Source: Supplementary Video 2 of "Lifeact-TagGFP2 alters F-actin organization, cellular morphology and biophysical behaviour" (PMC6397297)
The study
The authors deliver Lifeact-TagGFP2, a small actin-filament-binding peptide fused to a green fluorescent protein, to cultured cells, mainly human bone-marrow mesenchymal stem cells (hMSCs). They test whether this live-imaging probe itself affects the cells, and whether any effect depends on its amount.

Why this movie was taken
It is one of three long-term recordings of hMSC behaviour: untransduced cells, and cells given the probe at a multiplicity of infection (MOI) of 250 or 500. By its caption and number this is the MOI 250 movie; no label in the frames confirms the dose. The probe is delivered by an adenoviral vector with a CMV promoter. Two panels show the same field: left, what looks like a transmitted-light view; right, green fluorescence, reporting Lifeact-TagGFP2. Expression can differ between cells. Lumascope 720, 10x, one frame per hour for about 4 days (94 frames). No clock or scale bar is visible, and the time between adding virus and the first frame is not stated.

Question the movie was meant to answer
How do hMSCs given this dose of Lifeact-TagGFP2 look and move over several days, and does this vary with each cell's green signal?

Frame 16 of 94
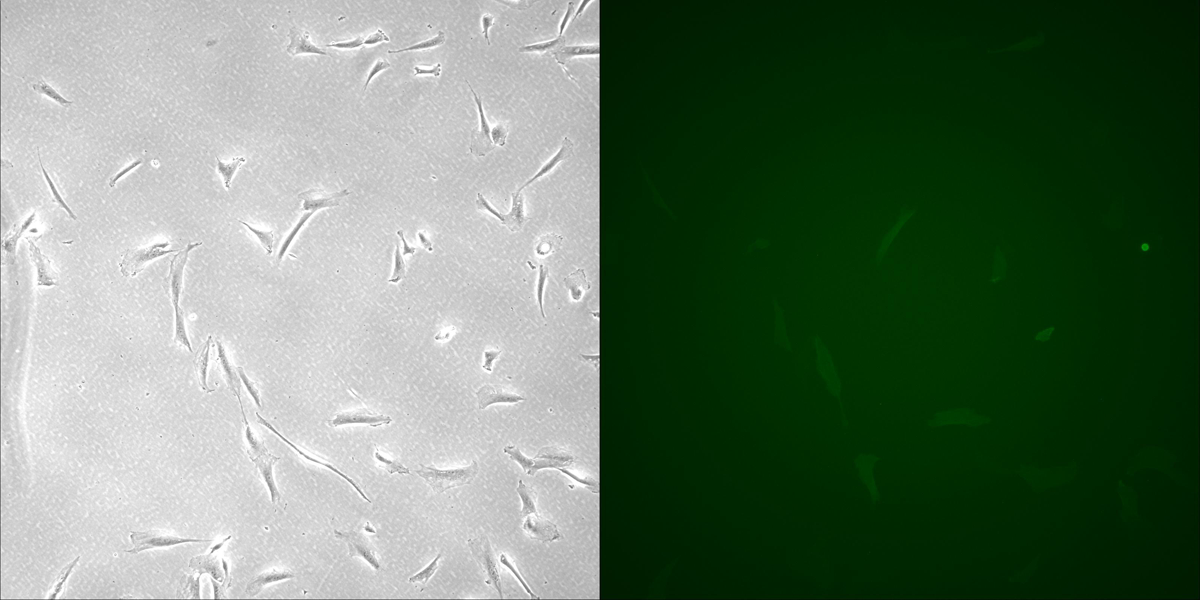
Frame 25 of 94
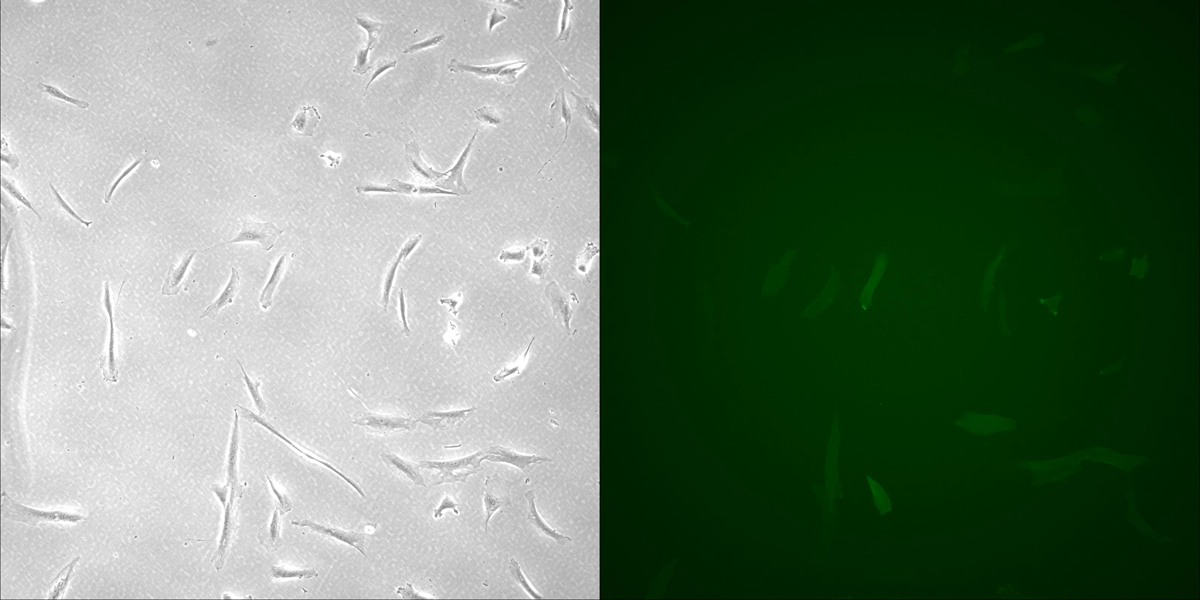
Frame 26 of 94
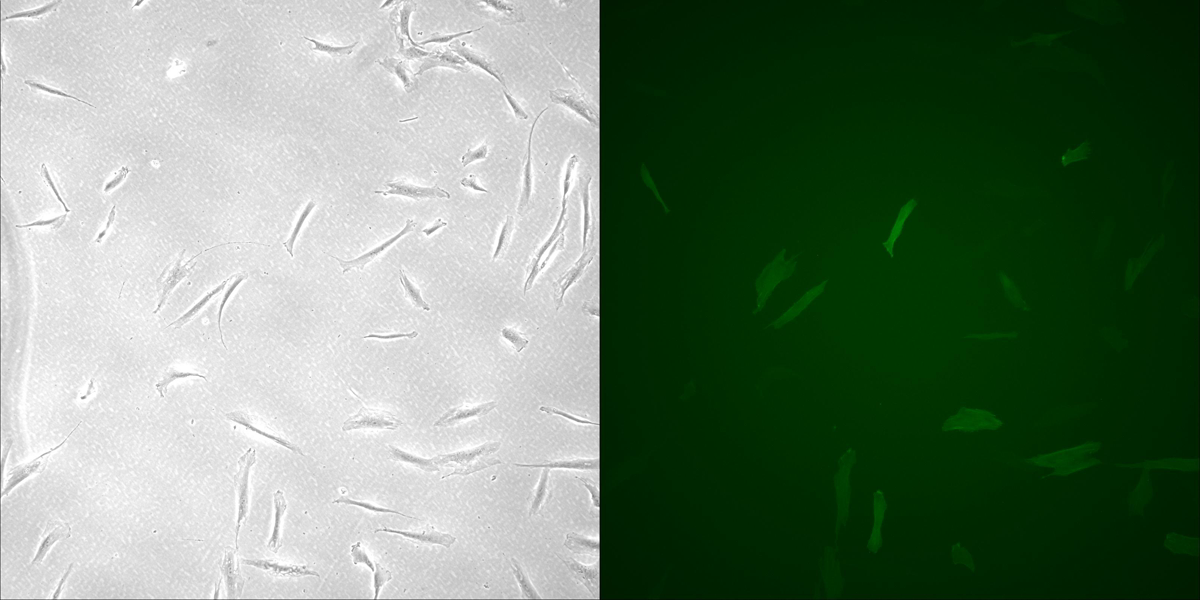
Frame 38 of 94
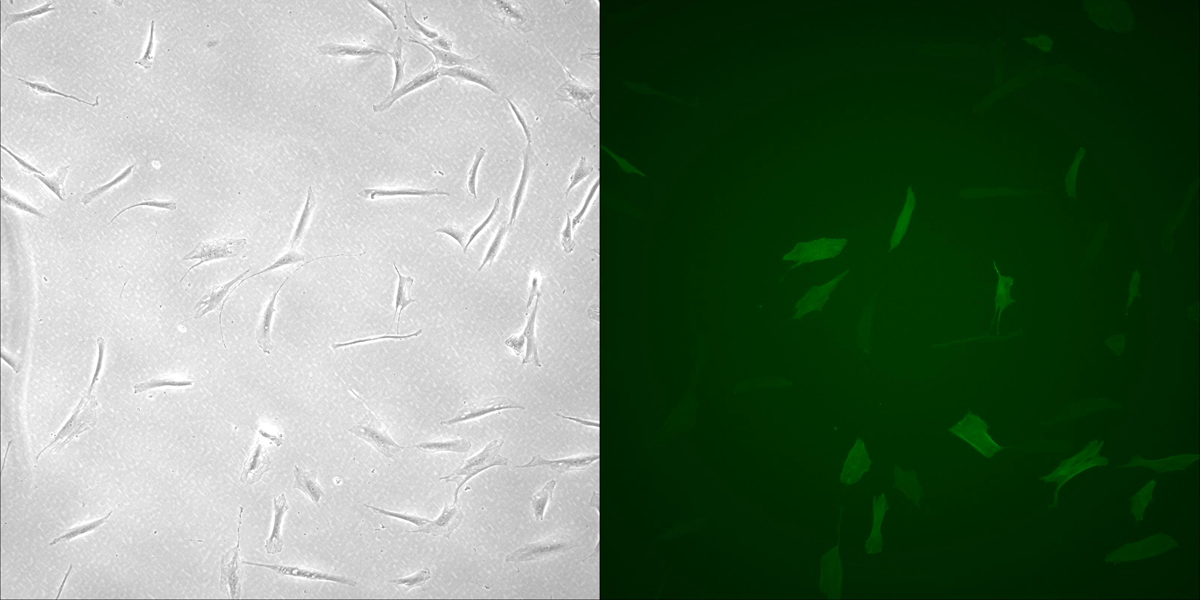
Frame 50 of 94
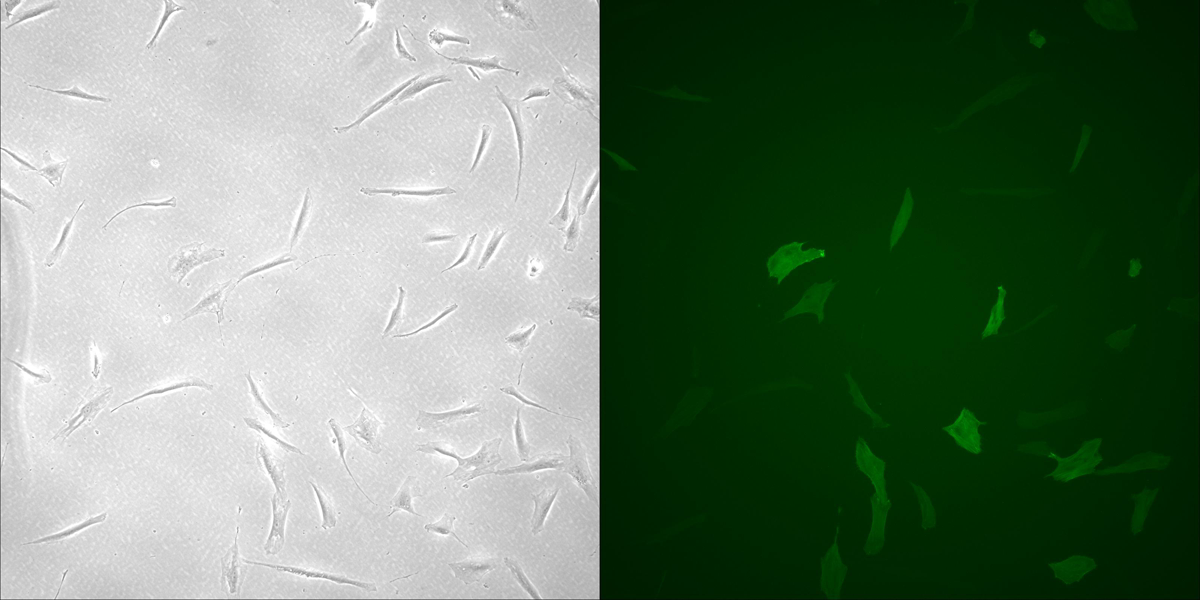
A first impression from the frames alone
Strong label tends to sit in broad, flat cells, and some of these are already broad when the signal is barely detectable. From frame 26 many clearly labelled cells are wide, thin and faint in transmitted light, while most unlabelled ones are narrow, refractile spindles. Wide patches below centre are already visible at frames 14-19, when the probe is only just traceable. That order suggests reverse causation: large, flat, slow hMSCs may present more surface to adenovirus or express CMV more strongly, and then appear to be slowed by the probe. Exceptions are clear: the late-bright cell right of centre, the central spindle and the threadlike spindle are narrow. The recording gap also prevents most identities being carried from before to after.

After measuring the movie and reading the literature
Larger stem cells later glow brighter with probe
In two movies, most of the stem cells that were larger at the start of the second recording part ended up among the brighter ones about two and a half days later (7 of 9 and 6 of 6, against 2 of 10 and 0 of 6 smaller cells), but all already carried the probe by then, and the earlier frames do not show that size came first.

The deciding test cannot be run: neither movie shows cells before virus or with a fluorophore-only adenovirus. The nearest substitute, size before the frame 25/26 jump, did not predict later signal at MOI 250 (n=7, rho -0.07; n=11, rho 0.24) and is inconclusive at MOI 500 (n=6). Whether broad cells take more probe, or probe broadens cells, is therefore undecided.

The pattern itself is partly there. With the untransduced movie's blank green panel as background (no false detections), brighter cells at MOI 250 are wider at frames 30-94 (rho 0.5-0.7). Above the detection floor this shrinks to 0.46 for width and a non-significant 0.26 for area at frame 94, and to nothing at frame 30. At frame 19 brighter cells were more elongated. In transmitted light, labelled and unlabelled areas do not differ in 10 of 10 frames, and widths differ in 2 of 10. Part of the impression comes from comparing channels: green outlines often pass the dark phase core.

Two of six hand-picked cells were broad when barely detectable; another widened as signal rose.

After the jump there is a time order. At MOI 250, 7 of 9 larger and 2 of 10 smaller cells ended above the median signal (rho 0.76; 0.67 with starting signal controlled). At MOI 500 it was 6 of 6 and 0 of 6 (0.87; 0.86). Starting signal did not predict later area in either, and few cells grew: 6 of 19 and 4 of 12 by more than 20%. This is size predicting signal in 31 cells of two fields, not a cause. All already carried probe, so an early, saturating probe effect would look the same. Above the floor the MOI 250 raw correlation is 0.51 (p 0.11, n=11), mid-window tests are borderline or null, and the fold rise is unpredicted there. Early speed did not predict later signal, while brighter cells tended to be slower later (partial -0.44, p 0.067), which leans towards the authors' view.

The paper plots the association (Fig 2) against GFP summed over the outline, which grows with area by construction. Its GFP-only and protein controls favour a true probe effect; I know their plots by caption only. The nearest opened work, besides the paper, is a review showing that adenoviral expression varies with cell state (PMC8402812).

Verdict: a published association, a modest time order after frame 26, and an unproven cause.

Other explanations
A. The probe enlarges and slows cells, as the authors conclude (about 40% as the main cause; can coexist with the above). For: area rises with MOI and time in the paper, dose-response is lost with GFP alone, and delivered Lifeact protein reproduces it; median area rose 1.2-2-fold from frames 10-25 to 84-94, and area and signal rises tended to go together from 18-25 (rho 0.58, p 0.06, n=11), though truncation of dim cells inflates both; cell 12 widened; cells brighter at 26-32 tended to be slower at 84-94 with starting speed controlled (partial -0.44, p 0.067, n=19). Against: flat median area after frame 26 (0.96-fold and 1.1-fold) and null signal-to-area lag. In the first tracking at MOI 500, cells whose signal rose most grew least (rho -0.80, p 0.003, n=11); a growing cell spreads its signal thinner, so this is ambiguous. An early, saturating probe effect would fit all of these.
B. Measurement artefact (about 15% as the full explanation). For: dim cells are cut at the threshold (tracks 34 and 38 go from 149-164 px to 982-1278 px); the MOI 250 area trend is not significant above signal 9 and phase area shows no label difference. Against: MOI 500 holds above signal 9 (frame 94 rho 0.79, n=14) and in transmitted light (0.74-0.83 at frames 60-94).
C. Vector or handling stress/senescence raising both size and expression: untested. Polybrene enlarges and ages MSCs (PMC6306270), but no polybrene use was seen in the passages read of the source.
D. Less dilution in large, non-dividing cells: untested; compatible with the best explanation.

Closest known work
Nearest: PMC6397297 (opened), same probe, vector and cells and the same size-signal association, read as probe to shape from fixed snapshots and total intensity. Left as new: only the time order after frame 26 in 19 and 12 tracked cells.
PMC8402812 (opened in passages, review): adenoviral transcription varies between cells and does not follow genome number; cites cell-cycle dependence (titles of Suomalainen 2020 and Seidman 2001, not opened). Same idea that cell state sets adenoviral expression; no hMSC area or Lifeact data in the passages.
PMC3517526 (opened in passages): spreading and shape correlate with nonviral transfection of fibroblasts; surface averages, not tracked cells.
PMC6306270 (opened in passages): polybrene makes MSCs enlarged and senescent; a rival route.
PMC4769141 (opened in passages): LifeAct-GFP in hMSCs without disruption of bulk mechanics; no size-to-later-signal test in the passages.
PMC8231506 (abstract only): hMSCs lack the primary adenovirus receptor CAR.
Searches: checks.

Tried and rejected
Fixed-threshold area inflated rho to 0.79 at MOI 250; replaced by a cell-relative threshold with splitting and flat-field correction. The first tracker fragmented or swapped cells (its cell 3 ended as an 81 px piece). Its apparent pre-jump prediction (rho 0.62, p 0.08, n=9) became -0.07 (n=7) with better tracks. Tracks before frame 22 remain uncertain where cells cross. Phase contrast at MOI 500 counted debris as unlabelled; redone with 250-2500 px, leaving 1-4 unlabelled cells from frame 30, so that comparison is weak. Early signal to smaller later area at MOI 250 (partial -0.87, p 0.027, n=7) is reported but not relied on; it contradicts enlargement by probe and may be chance. The MOI 500 output of a check was cut off after its first pre-jump windows, so MOI 500 speed was read only for those (n=6, not significant). Divisions and senescence were not scored. The counts above and below the median were made from the per-cell lists printed in checks.

